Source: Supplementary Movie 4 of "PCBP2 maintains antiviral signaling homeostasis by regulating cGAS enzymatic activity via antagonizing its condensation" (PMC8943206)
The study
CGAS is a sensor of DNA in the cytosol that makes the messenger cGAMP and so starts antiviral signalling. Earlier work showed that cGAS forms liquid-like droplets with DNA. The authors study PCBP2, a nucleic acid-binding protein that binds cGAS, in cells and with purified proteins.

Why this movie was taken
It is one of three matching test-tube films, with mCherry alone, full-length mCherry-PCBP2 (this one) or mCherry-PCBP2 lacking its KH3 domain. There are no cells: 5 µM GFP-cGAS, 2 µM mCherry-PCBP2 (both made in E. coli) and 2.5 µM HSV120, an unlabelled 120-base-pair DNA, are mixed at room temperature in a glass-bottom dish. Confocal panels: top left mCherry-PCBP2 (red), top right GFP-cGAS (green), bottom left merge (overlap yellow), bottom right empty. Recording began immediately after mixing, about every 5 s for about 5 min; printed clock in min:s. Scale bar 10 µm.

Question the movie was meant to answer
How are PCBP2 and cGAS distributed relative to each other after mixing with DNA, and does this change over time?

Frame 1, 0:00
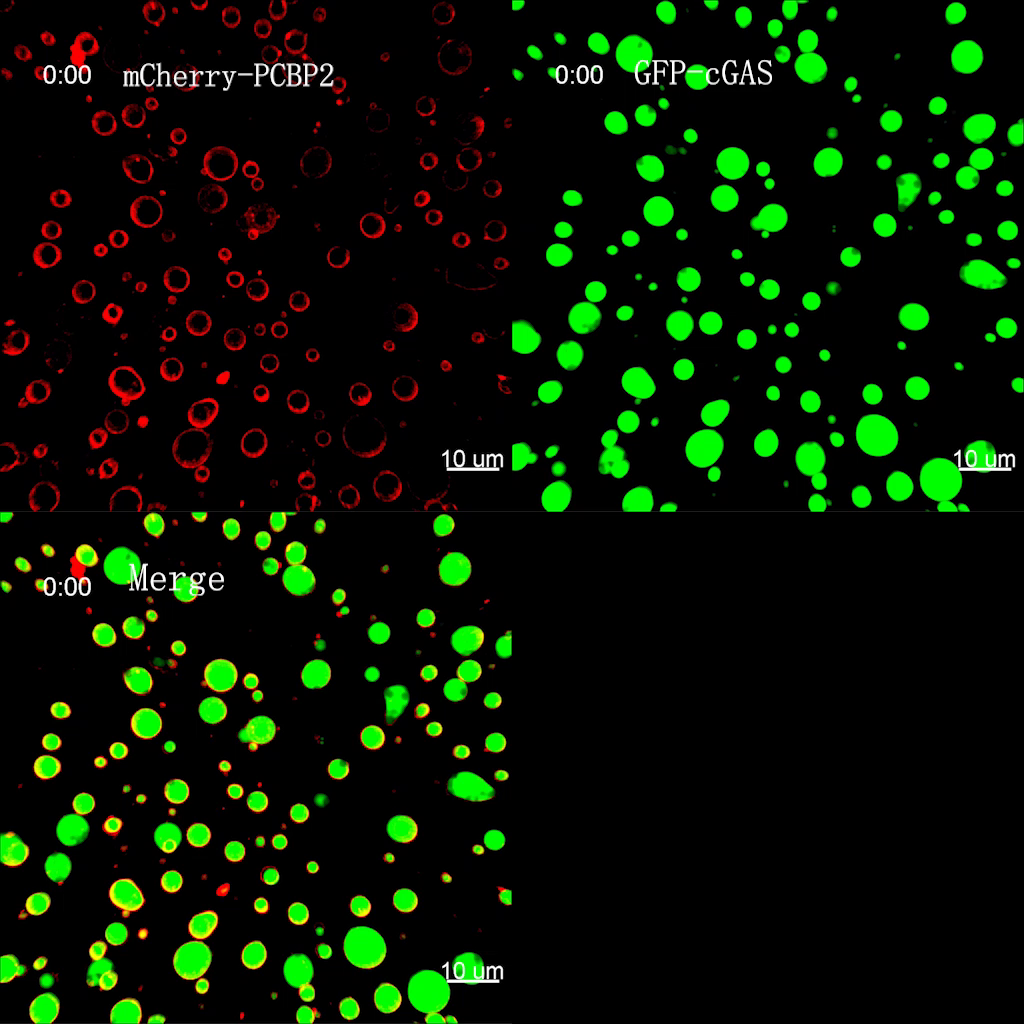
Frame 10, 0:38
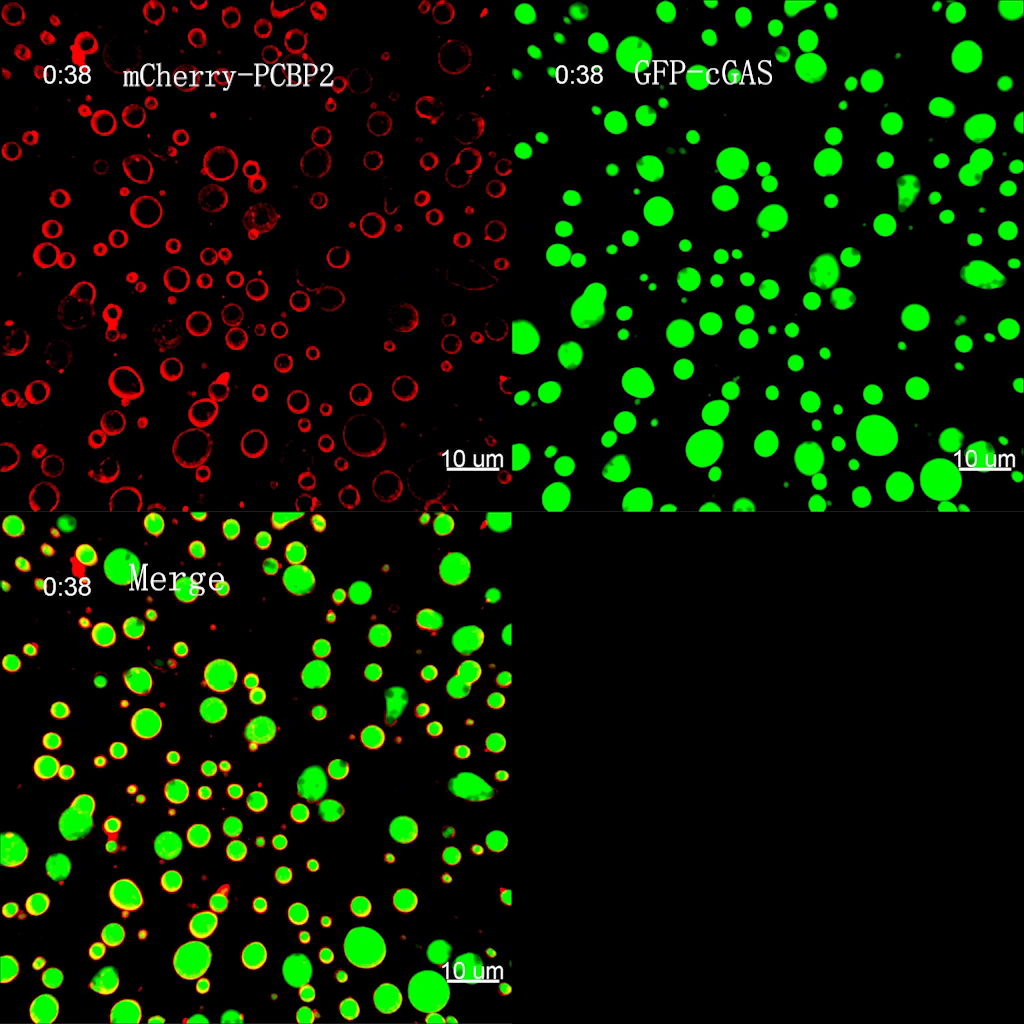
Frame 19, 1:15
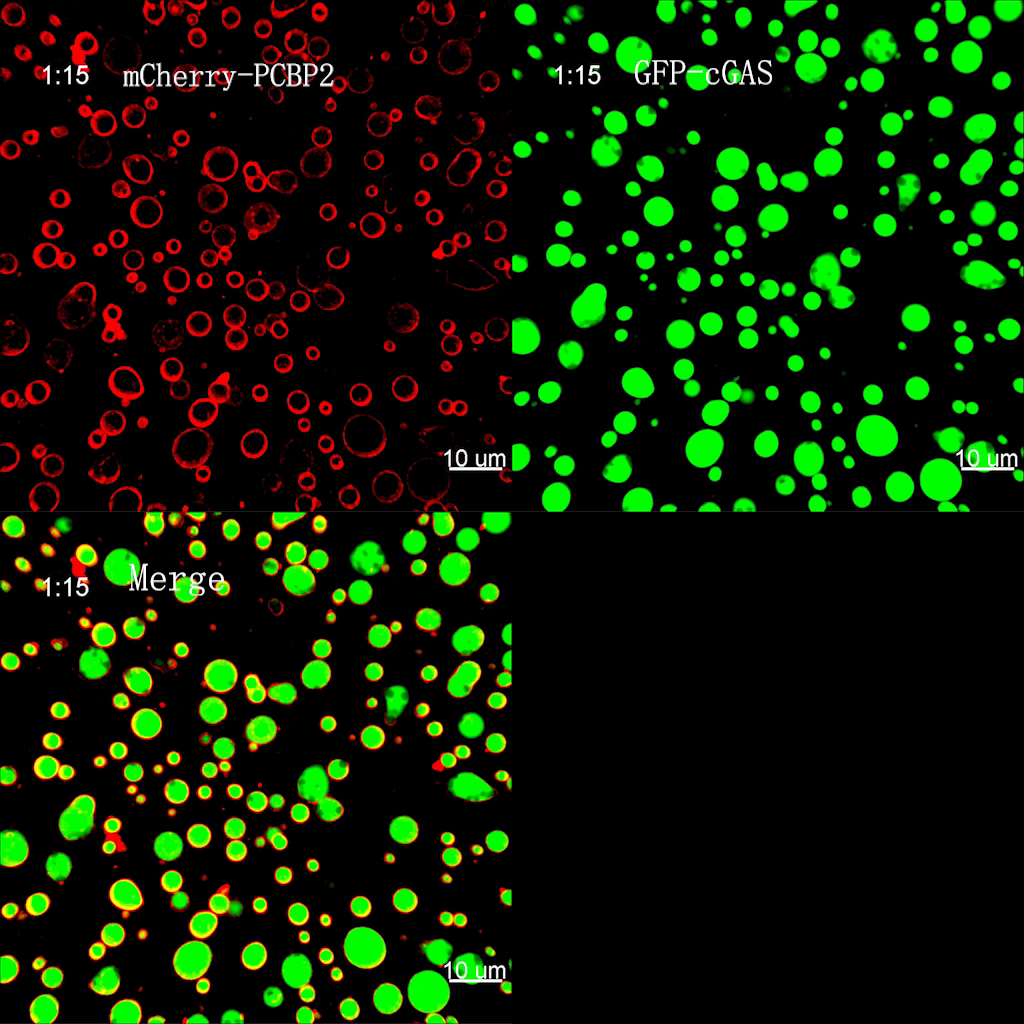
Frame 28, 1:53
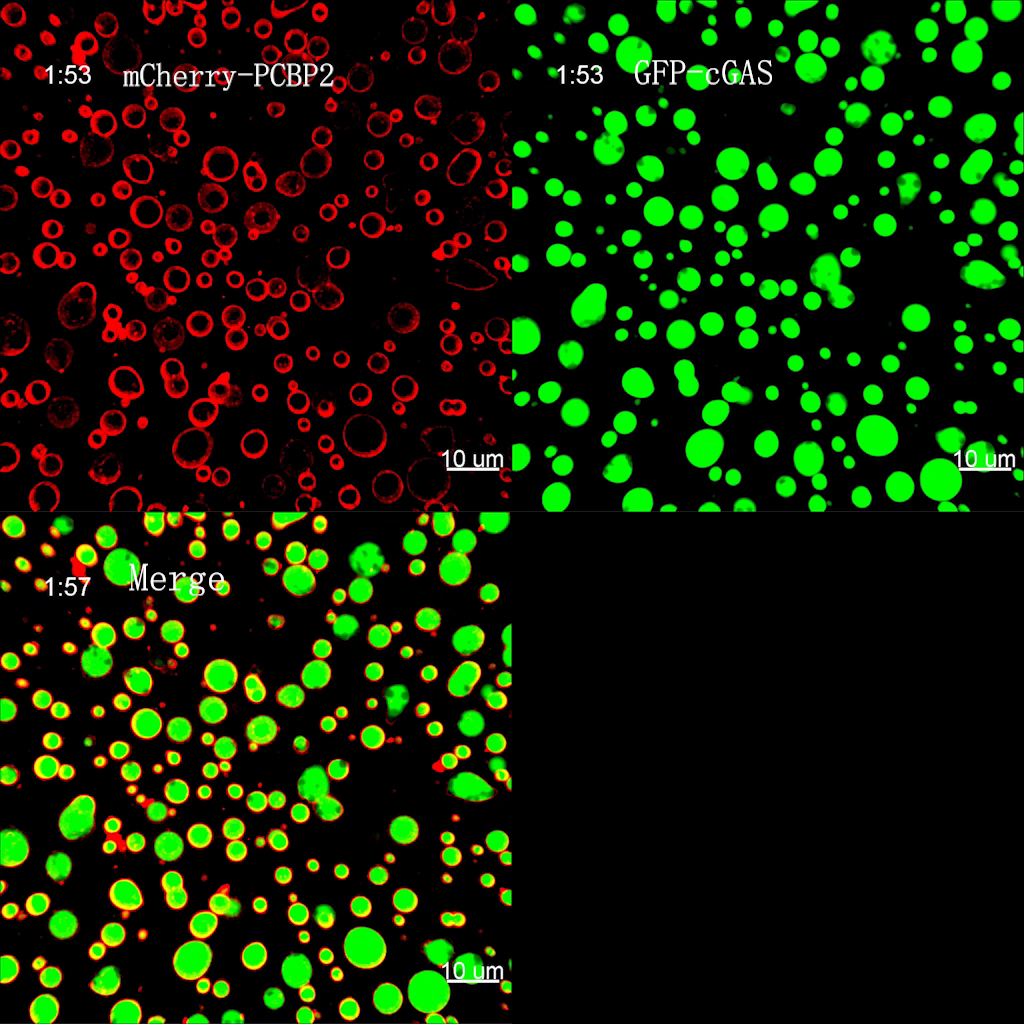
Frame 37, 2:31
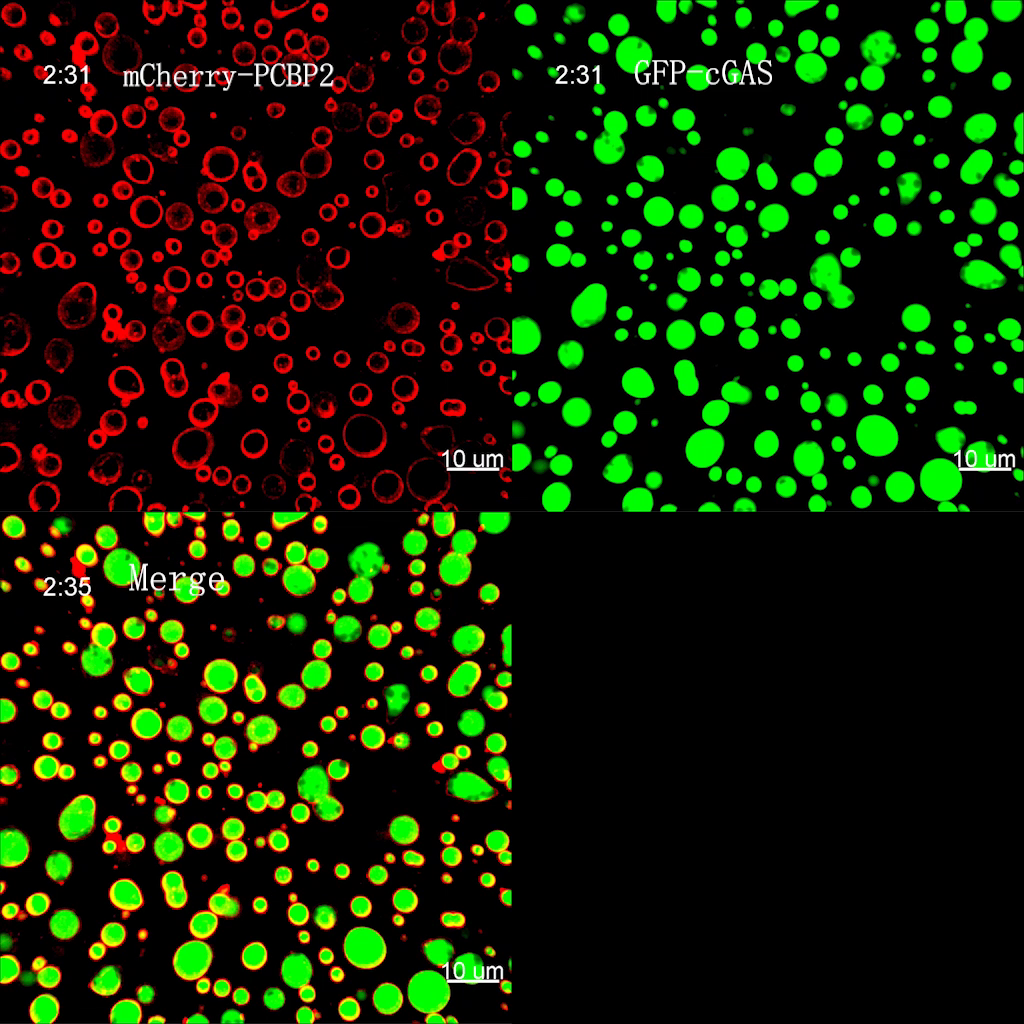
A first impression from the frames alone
PCBP2 forms a shell on cGAS-DNA droplets that is present at the first frame, strengthens and does not fill larger cores. Seen: PCBP2 rings surround PCBP2-poor cores at 0:00 and still do at 4:57, although outlines brighten about 1.7-fold (notes). The ring gains signal much more than it widens. PCBP2 and cGAS bind each other and both bind nucleic acid, so mixing through the droplet would be a reasonable expectation. Inference: PCBP2 may find few free binding sites in the dense cGAS-DNA interior, may form a second immiscible phase that wets the first, or may be trapped kinetically where it first landed. These options imply different effects on cGAS, DNA and ATP/GTP access. Dim signal from inside a dense, saturated droplet is a weaker alternative.

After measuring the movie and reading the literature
PCBP2 coats cGAS-DNA droplets, many cores stay dark
In one test-tube film, the protein PCBP2 forms a ring around nearly all larger droplets of cGAS and DNA from the first recorded frame, and five minutes later 44 of 78 such droplets still have a core that looks nearly empty of it.

The experiments that could name the mechanism are missing: no bleaching, unclipped z-stack, tag swap or reversed order of addition can be had from this film. What can be checked is where PCBP2 sits, and how firmly the core stays empty.

The coat is real. Of droplets larger than 200 pixels, 36 of 37 carry a ring in the first frame and 75 of 78 in the last. With mCherry alone, or PCBP2 lacking KH3, no droplet carries one (0 of 23 and 0 of 29 at the end); both proteins are instead dimmer inside droplets than outside. So rings are not made by edge optics. The peak lies on the cGAS boundary.

The claim that cores stay empty needs narrowing. All 37 larger droplets have a core under 10% of the rim at first, but only 44 of 78 at the end. Later sets include fresh arrivals and oblique cuts. In 24 droplets followed throughout, 18 keep an inner half under 5% of the outline (median 1.7, mean 15.4) and 6 do not.

Nor does the ring brighten far more than it widens: both grow about 1.5-fold. Inner half-width grows in 19 of 22 droplets, including 10 of 13 with sharp green edges, though more in blurred ones. The display clips black and saturates white, which makes a brightening ring look wider. Slow entry is therefore open. Brightening itself is confounded: red also rises in the mCherry film, from 137 to 226, and falls in the KH3-deleted one.

I favour attachment at the surface with limited access to a crowded interior. Exclusion of inert mCherry fits, but this is inference. A coat that hinders fusion would explain the smaller droplets. Yet some ringed droplets fuse with red left at the seam while others abut for minutes, join rates are too few to compare (9 of 615 against 6 of 210 and 6 of 253 droplet-intervals), and PCBP2 reduces cGAS droplets with dose anyway.

The paper already reports that PCBP2 accumulates around droplets, shrinks them and makes multilayered structures, with the same rings in Fig. S8e. Comparable coats are known for engineered amphiphilic proteins and MEG-3. What is left is an unplotted time course from one film, whose display limits keep it from deciding between surface adsorption, a second phase and slow entry.

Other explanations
1. Kinetic trapping or slow inward entry (about 25%). For: inner half-width grows in 19 of 22, including 10 of 13 sharp-edged droplets; 20% depth 0.67 to 0.94 um; fewer dark cores later. Against: widening is larger with blurred green edges (change against edge width, Spearman 0.73) and tracks the rise in brightness (0.58), as focus and clipping would give.

2. A second PCBP2-rich phase wetting the droplet (about 12%). For: the paper speaks of multilayered structures; small red-rich bodies are visible. Against: PCBP2 plus DNA without cGAS makes no droplets (Fig. S8a). PCBP2 plus cGAS without DNA is not shown in Fig. S8. The sharpest coats are near optical resolution.

3. Dim red from inside a dense droplet, by attenuation or quenching (about 8%). Against: controls show no rings. Not excluded: controls are darker inside than outside, and no tag swap exists.

4. For the brightening alone: instrument drift (about 40% as a substantial contributor). For: red also rises in the mCherry film, which has no ring (dilute 137 to 226; core 3.1 to 18.6). In deltaKH3 it falls, 219 to 162. Against: no measurement separates drift from recruitment.

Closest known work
Nearest: PMC8943206 (source, opened): same shell, same film. Left over: only the time course and partial filling measured here.

PMC12424167 (opened): engineered MBP- or GST-RGG proteins film RGG-RGG condensates, slow fusion, shrink droplets. Same core-shell look; differs in engineered proteins and measured tension.

PMC8758715 (opened; commentary on Folkmann 2021): MEG-3 clusters coat PGL-3 droplets and prevent coarsening. Same surface coat; different proteins.

PMC8316449 (opened): simulated surfactant clients enrich at the interface, lower tension, limit size; notably they remain substantial in the core, unlike most early droplets here.

PMC12135389 (opened): cGAS review lists PCBP2 as an antagonist of condensation via KH3; no shell in the matching passage.

PMC9417938 (not opened; search abstract): cGAS-DNA droplets, the base system.

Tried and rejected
Edge optics as cause of rings: rejected, 0 rings in both controls. Lateral drift: at most 0.3 px. 'Ring brightens much more than it widens': rejected, both about 1.5-fold, with clipping and saturation biasing each. 'Widening is only defocus': rejected as a full account, since 10 of 13 sharp droplets widen; clipping still possible. Fusion slowed by the coat: tested crudely, 1.5% against 2.9% and 2.4% joins per droplet-interval, inconclusive. Brightening as pure recruitment: not accepted. First width script crashed, rerun in a check.

